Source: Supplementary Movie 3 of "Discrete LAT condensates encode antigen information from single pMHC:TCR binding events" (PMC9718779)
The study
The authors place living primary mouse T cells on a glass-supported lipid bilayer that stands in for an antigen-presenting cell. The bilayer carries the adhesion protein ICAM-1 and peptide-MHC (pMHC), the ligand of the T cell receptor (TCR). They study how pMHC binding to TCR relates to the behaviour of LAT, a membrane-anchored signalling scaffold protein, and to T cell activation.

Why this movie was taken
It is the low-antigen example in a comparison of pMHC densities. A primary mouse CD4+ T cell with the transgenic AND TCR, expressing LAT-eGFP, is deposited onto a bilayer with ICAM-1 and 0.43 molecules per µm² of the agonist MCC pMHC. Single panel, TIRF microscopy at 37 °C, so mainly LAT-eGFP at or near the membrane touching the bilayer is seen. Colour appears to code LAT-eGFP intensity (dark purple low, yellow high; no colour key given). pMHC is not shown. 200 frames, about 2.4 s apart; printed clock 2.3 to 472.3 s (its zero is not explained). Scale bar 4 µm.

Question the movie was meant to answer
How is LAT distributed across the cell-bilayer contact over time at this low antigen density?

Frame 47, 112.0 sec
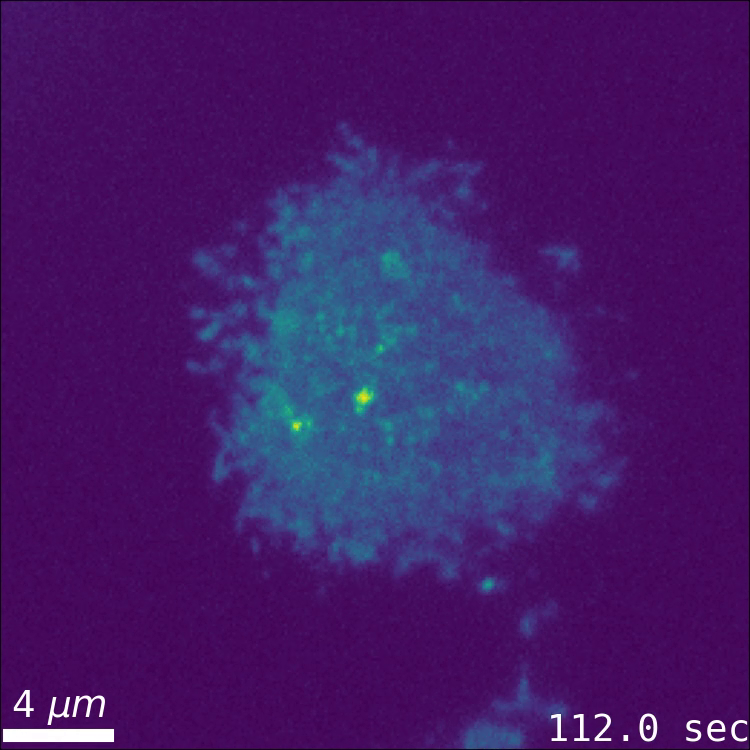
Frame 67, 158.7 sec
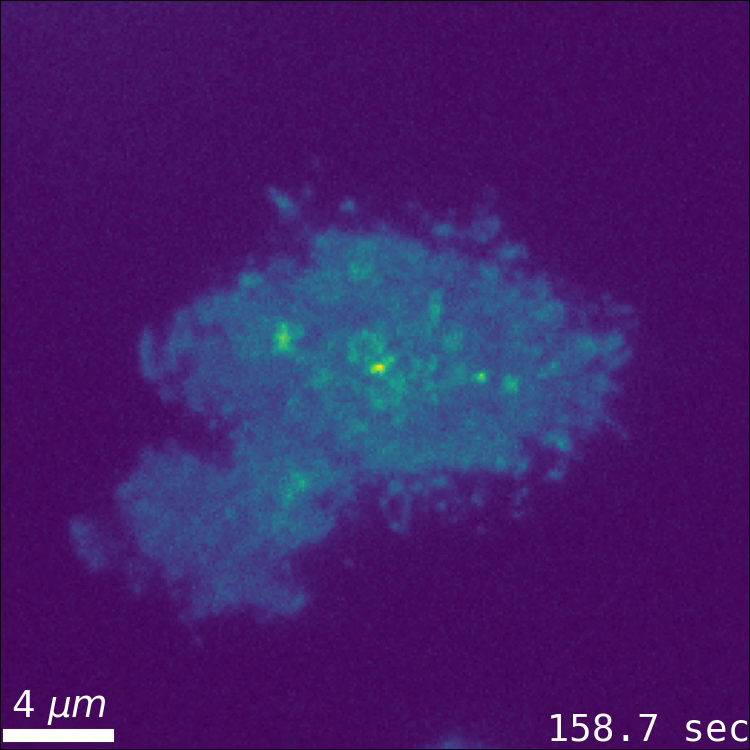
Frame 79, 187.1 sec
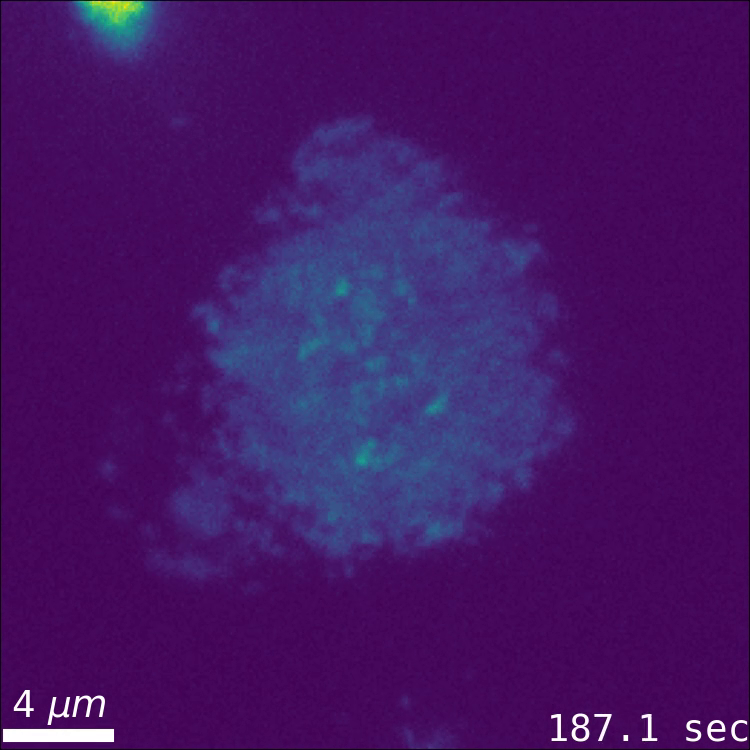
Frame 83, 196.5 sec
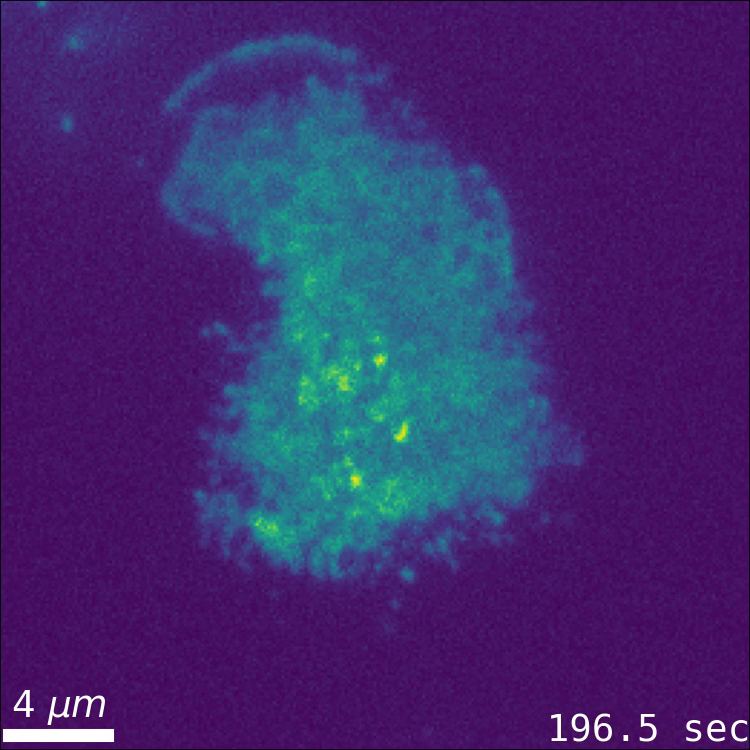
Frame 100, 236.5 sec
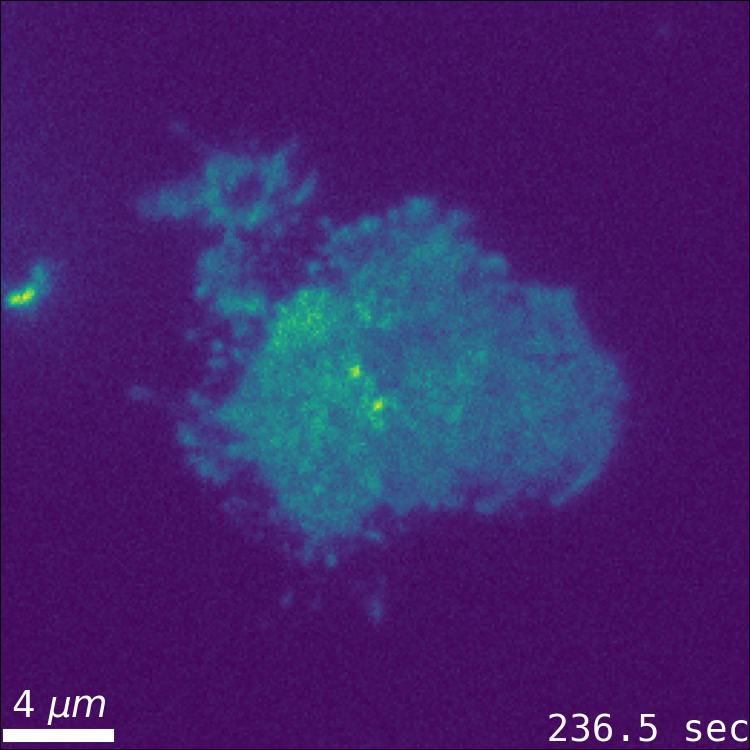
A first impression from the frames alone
LAT spots are mostly confined to older contact, suggesting a waiting time or exclusion from lamella. Seen: broad fresh lobes (158.7, 175.5, 196.5, 373.1, 458.3 s) are nearly free of bright spots while older contact in the same frame holds several. Established: LAT condensation can follow TCR binding only after a long delay. Inference: a cell that keeps moving its lobes every few tens of seconds may withdraw membrane before condensation can occur, so motility would limit antigen detection. Alternatives are flow sweeping spots out of lobes, or a lamella unable to support condensates.

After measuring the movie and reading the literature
Bright LAT spots favour older cell contact
In one crawling T cell on a low-antigen surface, the brightest clusters of the signalling protein LAT sit mostly in long-standing, inner contact, but once position is allowed for there is no clear shortage of new clusters in the interior of fresh lobes (7 seen, 9.8 expected).

What could not be tested comes first. Movie 3 does not show pMHC, so binding in its lobes and the delay after it are unseen, and no experiment slows protrusion. The cause is therefore inferred.

The observation holds in this one cell. After inverting the colour scale and normalising each frame, which is stretched to its own maximum, the brightest spots are about 4.4 times denser in contact older than 72 s than in contact younger than 36 s. This disappears at low thresholds, where ruffles and filopodia are counted.

Older contact is also inner and LAT-rich. Bright spots rise about tenfold from rim to centre. At 1.5-2.5 um from the edge, young and old contact are alike; deeper in, old contact still has more, though young area there is scarce. The reader's own criterion was births matched for edge distance and LAT. More than 1.5 um inside, 7 of 63 births fell in young contact against 9.8 expected: no clear age effect, but a moderate one is not excluded. Including births nearer the edge gives 42 of 139 against 53.0. Where spots reach peak brightness is more clearly biased, 38 against 56.9. Injected spots were recovered less often in young contact, 115 of 150 against 148 of 150, which explains part of the deficit.

The other movies do not settle it. Interior young births were 0 of 38 in Movie 5 (2.0 expected) and 0 of 38 in Movie 7 (1.7 expected), neither significant. Lenient tracks in Movie 7 even show more young births than expected, 82 against 64.9, and no peak-position bias.

The economical explanation is the published one: condensates start about 23 s after binding, last about 30 s and travel inward, so mature spots gather in inner contact. Inward drift in Movie 3 was weak (55% of tracks), so transport rests on the paper. A position effect on binding or condensation is a real rival: in Movie 5 both increase towards the centre, although the paper reports a slight peripheral preference.

The claim that motility limits detection is plausible in timing: 44% of new interior contact is withdrawn within 32 s. But the single lobe binding followed in Movie 5 counts against it. That complex bound in a lobe, remained bound as the lobe retracted, moved about 2.3 um inward, and condensed at the edge about 40 s later. One event shows that retraction need not abort detection, not how often it does.

New here is only the sorting by local contact age, in one cell.

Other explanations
1) Motility limits detection. For: about 44% of new contact that got >1.5 um inside is withdrawn by 32 s, the paper's about 7 s binding plus 25 s delay. Against, 1 event: in Movie 5 a pMHC circled from frame 47 (contact age 36 s, just past my young cut-off; 0.96 um from the edge) stayed bound as the lobe retracted; LAT appeared at the edge at frames 65-68, about 40 s after binding. The five "young" bindings without a condensate in a check are not evidence: only 1 of 18 in-mask bindings was young, the rest lay outside the cell mask. 10%.

2) Central bias of binding or condensation, or a rim/lamella that supports neither. For: in Movie 5 LAT births rise from 3.4 to 13.9 and pMHC binding from 0.9 to 3.2 per 100 um2 per min, rim to centre (52 and 18 events); Supplementary Fig 1g falls at the extreme edge. Against: young-contact births exist in Movie 3 (42 of 139), and the text reports a slight peripheral preference. 18%.

3) Lower LAT and poorer detectability in lobes. For: relative LAT 0.83-0.98 young vs 1.24 oldest; injection 77% vs 99%. Against: in Movie 3 the peak bias survives LAT matching. 12%.

4) VAMP7 vesicles, seen >30 s after landing without pMHC. For: Movie 5 has 53 LAT tracks but only 22 pMHC tracks, though dye bleaching also explains that. 10%.

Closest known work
Nearest: PMC9718779 (source, opened). Same cells and movie; delay, lifetime, radial distribution and inward transport. Left as new: only the sorting by local contact age and the lobe-lifetime numbers, in one cell.
PMC3701909 (eLife 2013, opened by passages): single agonist pMHC:TCR with ZAP70 on bilayers; binding and ZAP70 recruitment almost immediately after landing, radial inward transport. No LAT, no lobes.
Abstract/opening only, not opened: PMC5964120 (LAT microclusters precede vesicular LAT), PMC6336795 (delays in microcluster assembly), PMC12936205 (some microclusters move outward); PMC5775504 (durable stimulation in motile kinapses).

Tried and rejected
Low-threshold peak counts: inflated by ruffles and filopodia. Spot excess scaled to cell median: interior births per area were lower in young contact, but unmatched; replaced by local-LAT scaling. A first case-control script returned no output and was rewritten. Movie 5's five "young" non-condensing bindings: withdrawn as evidence (mostly outside the mask). Movie 5 limits: cell already spread at frame 1 (treated as old), late frames cropped, circles are the authors' detections, located by my ring filter and checked by eye. P values treat births as independent within one cell and are optimistic.

